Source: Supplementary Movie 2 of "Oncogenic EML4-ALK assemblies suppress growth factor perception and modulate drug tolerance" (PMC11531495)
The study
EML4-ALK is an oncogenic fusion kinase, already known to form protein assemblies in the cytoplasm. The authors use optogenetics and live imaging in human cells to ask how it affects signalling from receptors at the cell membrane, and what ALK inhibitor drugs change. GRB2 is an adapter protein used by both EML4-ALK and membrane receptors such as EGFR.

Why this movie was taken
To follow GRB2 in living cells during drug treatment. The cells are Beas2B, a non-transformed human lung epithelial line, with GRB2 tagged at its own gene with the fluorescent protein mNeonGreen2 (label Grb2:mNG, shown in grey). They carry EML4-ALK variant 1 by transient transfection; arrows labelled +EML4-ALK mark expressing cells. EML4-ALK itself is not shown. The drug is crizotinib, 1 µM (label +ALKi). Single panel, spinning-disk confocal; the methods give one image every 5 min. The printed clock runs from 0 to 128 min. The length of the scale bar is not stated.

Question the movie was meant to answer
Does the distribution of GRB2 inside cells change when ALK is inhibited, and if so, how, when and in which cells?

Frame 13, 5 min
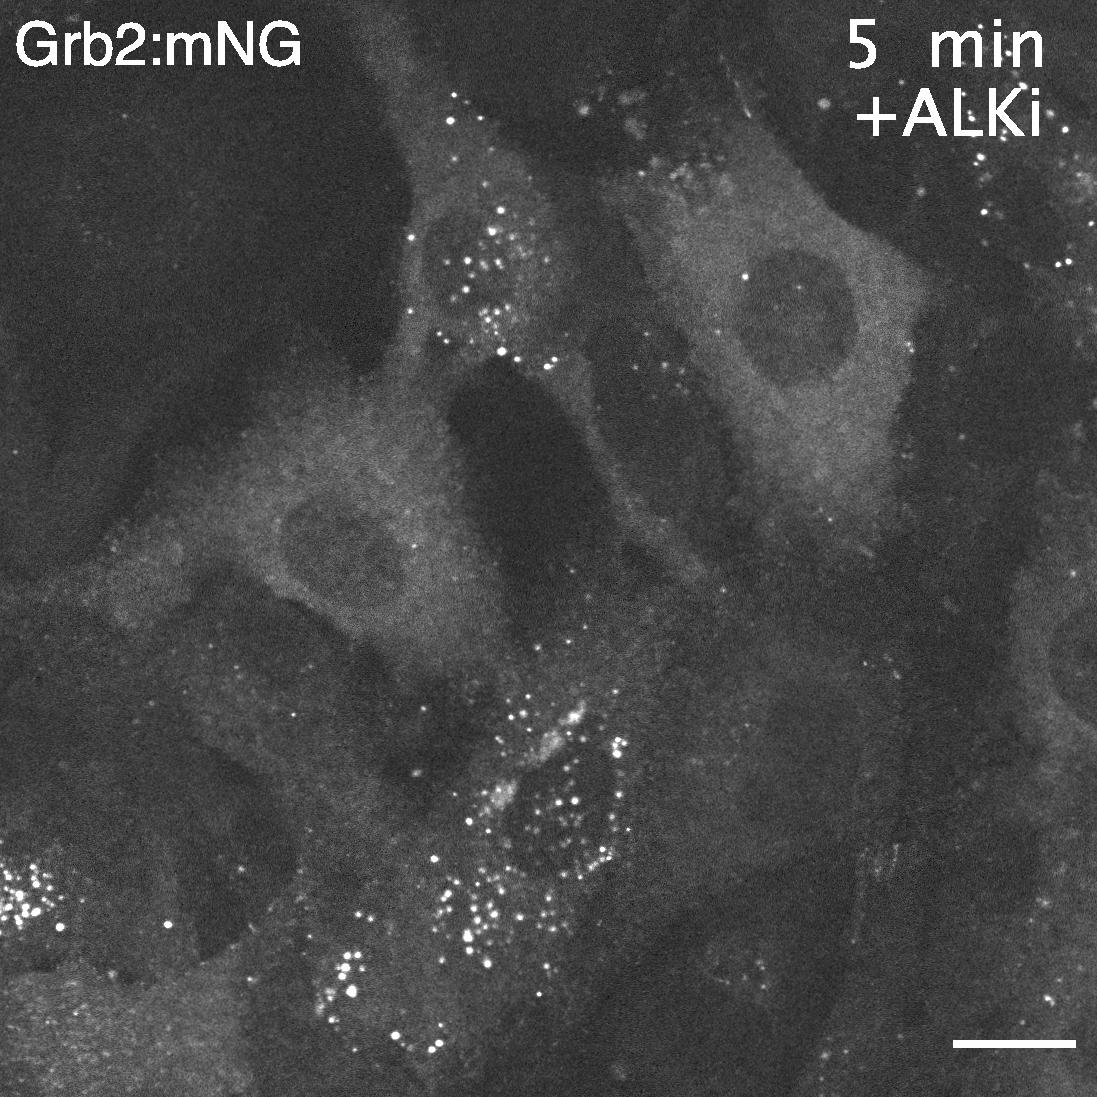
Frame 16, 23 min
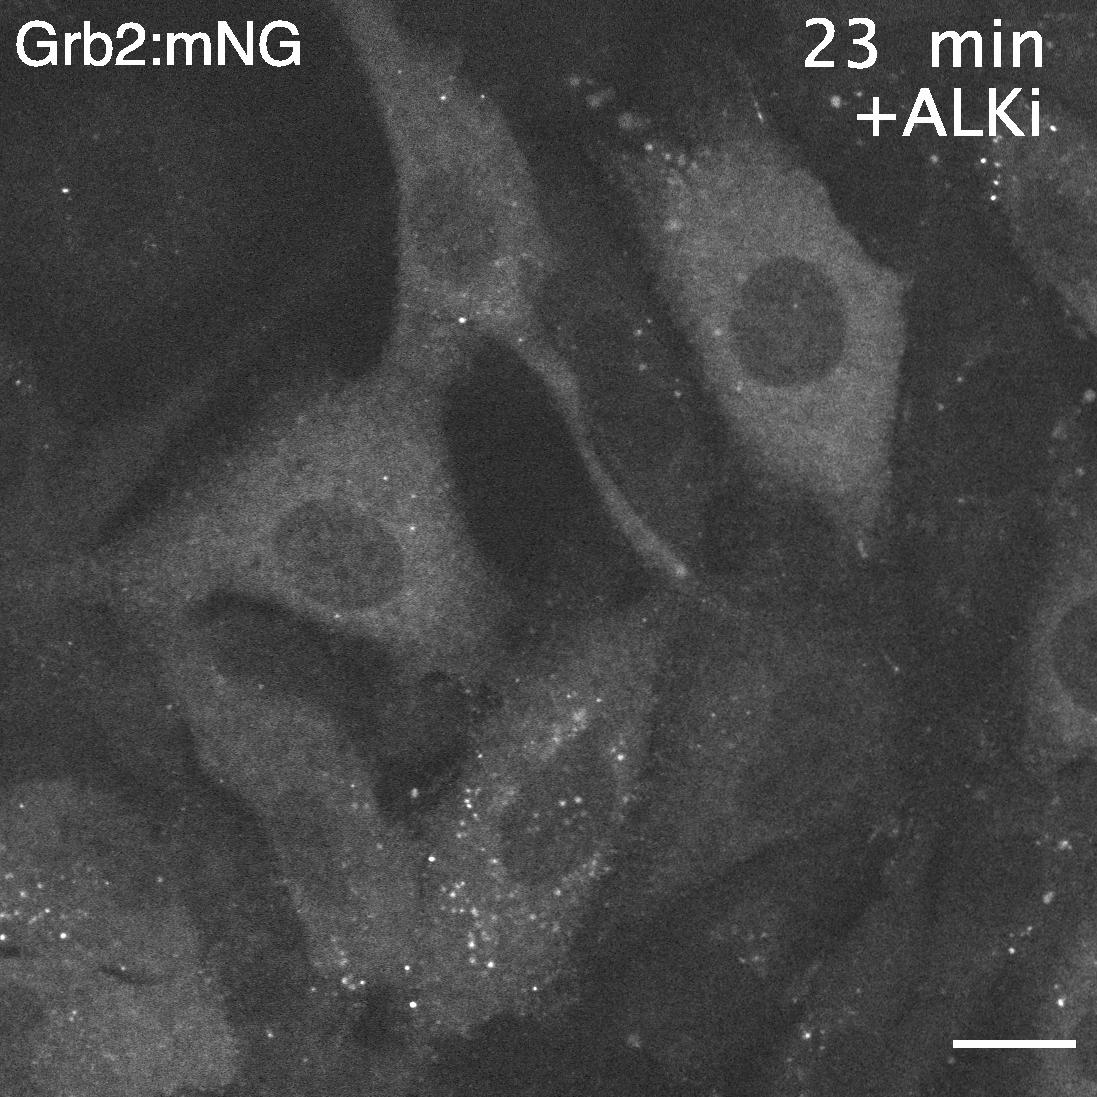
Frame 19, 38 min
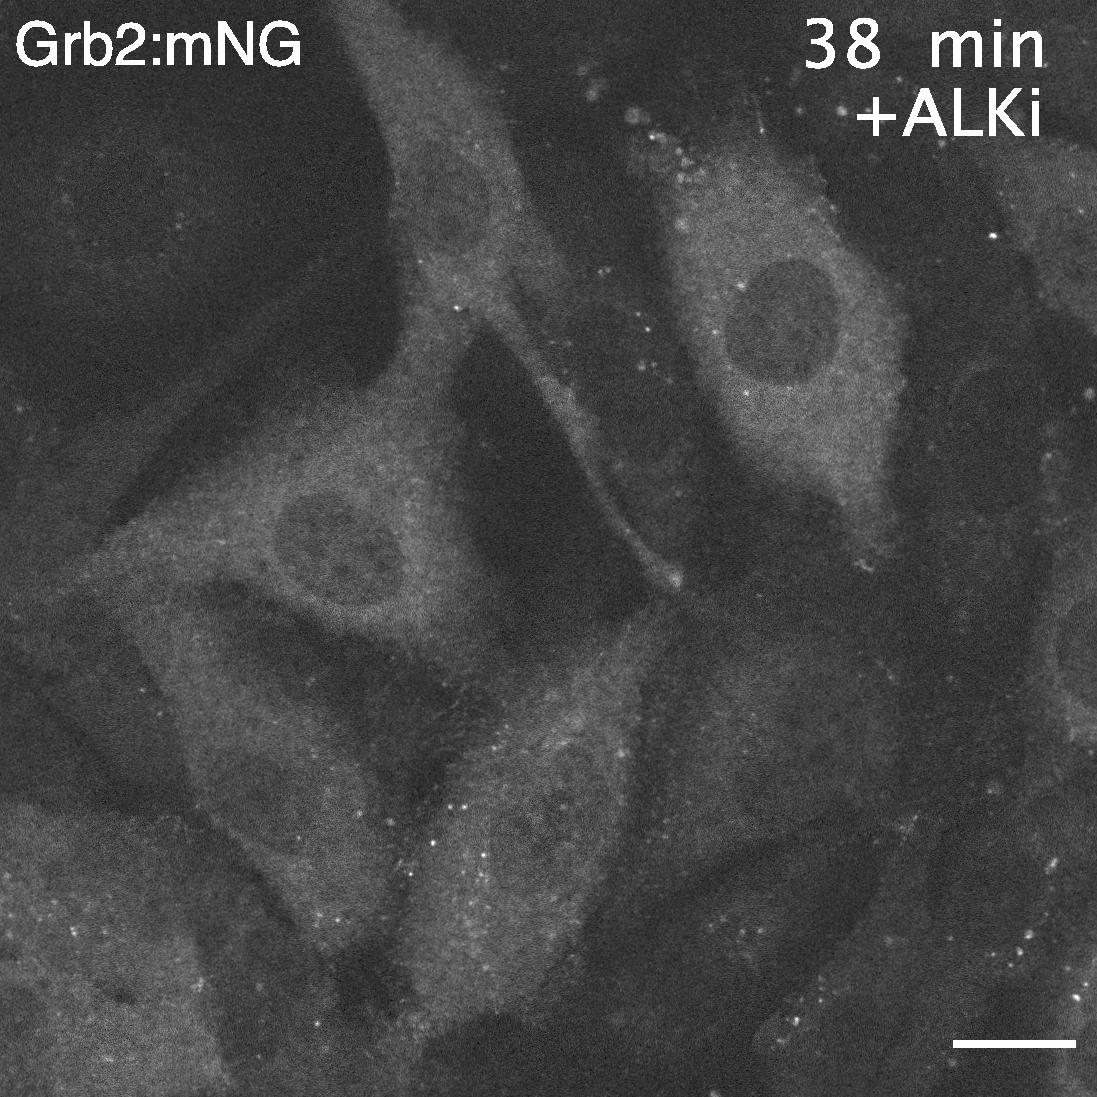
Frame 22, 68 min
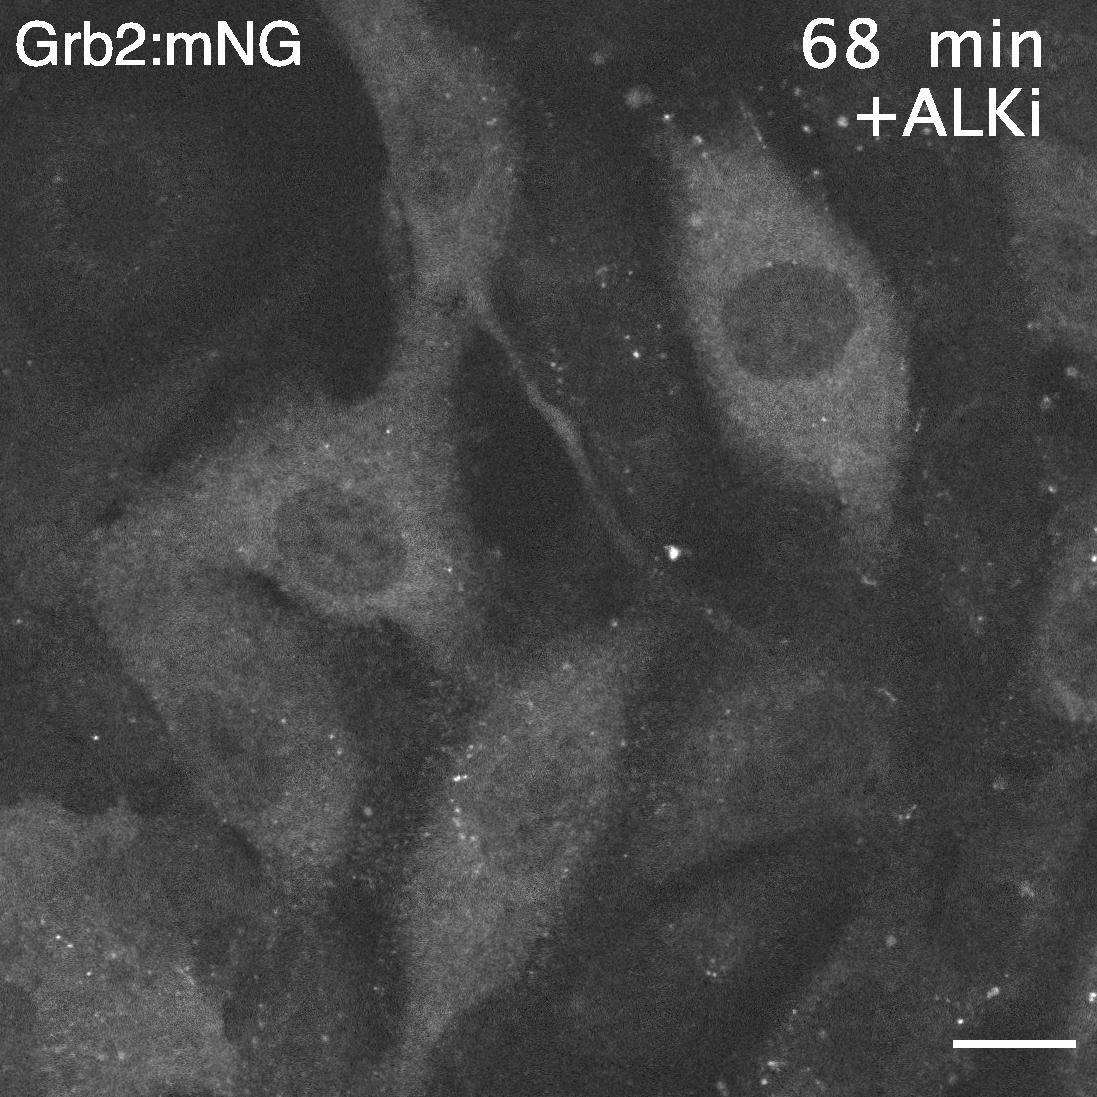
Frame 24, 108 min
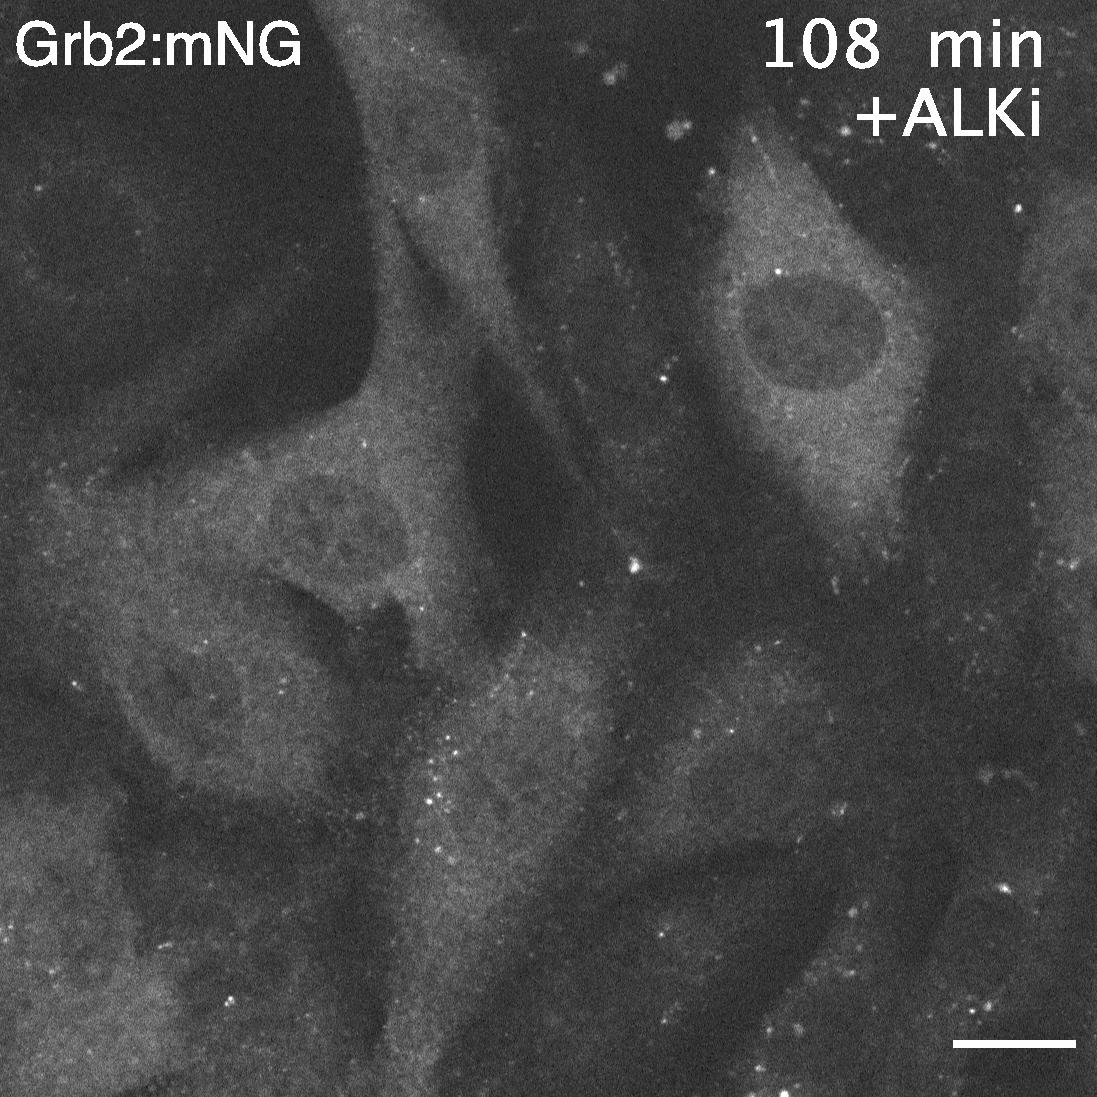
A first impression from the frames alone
GRB2 leaves the assemblies on nearly the same schedule in cells with very different loads. Seen: the lower marked cell starts with more than twice the punctate GRB2 of the upper one, yet both drop steeply between 5 and 23 min. The punctate left-edge cell and the elongated cell fade over a similar period. What remains at 23 to 28 min is mostly small, dim puncta, so assemblies seem to fade progressively rather than only vanish one by one. Known: a kinase inhibitor stops new phosphorylation, and phosphatases must remove existing sites. Inference: release is paced by a step shared by every assembly (drug entry, dephosphorylation or GRB2 escape), with phosphatase capacity not saturated by the larger load. With images 5 to 8 min apart and few cells, this is only suggestive.

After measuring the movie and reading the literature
GRB2 spots fade on roughly similar timing
After an ALK-blocking drug is added, GRB2 spots in four of four cells dim to half in about 14 to 17 minutes, but the one cell with a clearly larger load is somewhat slower, so the movie does not show that load makes no difference.

The tests that would settle the mechanism cannot be run here: the movie has no vehicle arm, no phosphatase inhibitor, no dose series, no EML4-ALK channel and only four usable cells. What follows concerns timing.

EML4-ALK gathers the adapter GRB2 into bright cytoplasmic spots, and blocking ALK releases it. The first reader saw cells with different amounts of clustered GRB2 lose it on nearly one schedule, and inferred a shared, unsaturated step.

The fall is real in four of four cells: punctate signal is flat to 5 min and down to 24-33% by 23 min. Spots and soma of a neighbouring cell persist, against focus loss and bleaching. The released GRB2 is not consistently seen as brighter cytoplasm: background rises clearly in two cells, slightly in one, and falls in one.

The schedule is similar, not identical. Half-times are 14.9, 17.2, 14.2 and 15.1 min. The lower cell carries 2.75 times the load of the upper and is about 2.3 min later, with an interval of -0.4 to 4.7 min that excludes zero at a stricter threshold. Between 13 and 23 min the upper cell keeps 22% and the other three 34-37%. Load therefore does not order the cells cleanly either way. The left cell is cut by the frame and the elongated one overlaps its neighbour, so their total loads are uncertain.

Does each spot dim? In the lower cell, 58 of 61 tracked spots fell from 5 to 18 min, with no significant dim-bright difference. In the upper cell, bright spots lost more (n=19, p 0.012). Shifted positions still link half as often as true ones, so tracks are imperfect. Counts of bright spots also fall. Progressive dimming is supported in one cell, and load-independence in none conclusively.

For the mechanism, a fixed absolute capacity per cell is disfavoured, since the lower cell loses signal about twice as fast in absolute terms; capacity scaling with cell size is not excluded. Spots with clipped pixels hold 75-91% of starting component signal. Slow GRB2 exchange, reported in PMC8127962, is another possible pacemaker.

The source paper gives t1/2 = 17 ± 2 min and plots individual cells. By eye they cross half at about 12-21 min, which includes all four cells here. Fig. 5 shows variable cluster number but not kinetics; the S8 panels could not be displayed. What is left as new is a question, rate against load, for the authors' larger dataset. The movie essentially restates Fig. 4H.

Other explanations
(1) Heavier cell is slower. For: 1 of 1 comparison of fully visible marked cells. Against: left and elongated are lighter by measurement, yet keep as much as lower from 13 to 23 min (0.34, 0.35 vs 0.37), so cell variation suffices. About 0.35.
(2) Capacity-limited removal scaling with cell size. Absolute loss over ROI area is 0.19, 0.24, 0.22 a.u./px/min for upper, lower, elongated, so not excluded in those three; left is 0.46, but its ROI is tight on a cut-off cell. About 0.2.
(3) Clipping and 5-8 min sampling hide differences. 75-91% of starting component signal is in clipped spots. A capped measure, less sensitive to clipping, still shows spread: at 18 min 0.38, 0.57, 0.36, 0.46. Contributor about 0.3; cannot create the fall.
(4) Focus loss or bleaching. Against: neighbour spots and soma persist. Below 0.03.
(5) GRB2 unbinding or EML4-ALK shrinkage sets the pace: PMC8127962 reports low, heterogeneous GRB2 FRAP recovery; the source reports ALK condensates shrinking. Cannot be separated.
Rivals overlap, so they do not sum to 1.

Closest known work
Nearest: PMC11531495 (source, opened): same experiment, single-cell release curves, t1/2 17 min. Left as new: only the comparison of rate with load and punctum brightness, which this movie does not settle.
PMC8127962 (opened, passages): adapter enrichment at EML4-ALK granules reduced after 24 h of 1 µM crizotinib; low, heterogeneous GRB2 FRAP recovery; no release time course in the passages read.
PMC8647013 (opened, passages): ceritinib and lorlatinib dissolve EML4-ALK foci, alectinib does not; no GRB2 release kinetics by load in the passages read.
PMC10202457 (opened, passages): an SH2 reporter quickly leaves EGFR and EGFR puncta after gefitinib; different receptor, no release rate against load in the passages read.
PMC8113584, PMC8892339: openings in search results only.

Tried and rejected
Checks gave no output and were redone as 16 and 22. First tracking, ranked by starting brightness, gave rho -0.31, p 0.03 in lower (5-23 min) and impossible brightening of dim spots in upper (1.77-fold); it suffers regression to the mean, so it was repeated ranked by the middle frame with a shifted-position control. That removed the trend in lower but not in upper at 5-18 and 13-23 min. Left (8-11 tracks) and elongated (5-8) are too few. Steady component counts were rejected as strong proof of dimming because of the noise floor. A true lag was not claimed, because of clipping and sampling. Eight literature searches found no load-resolved GRB2 release.

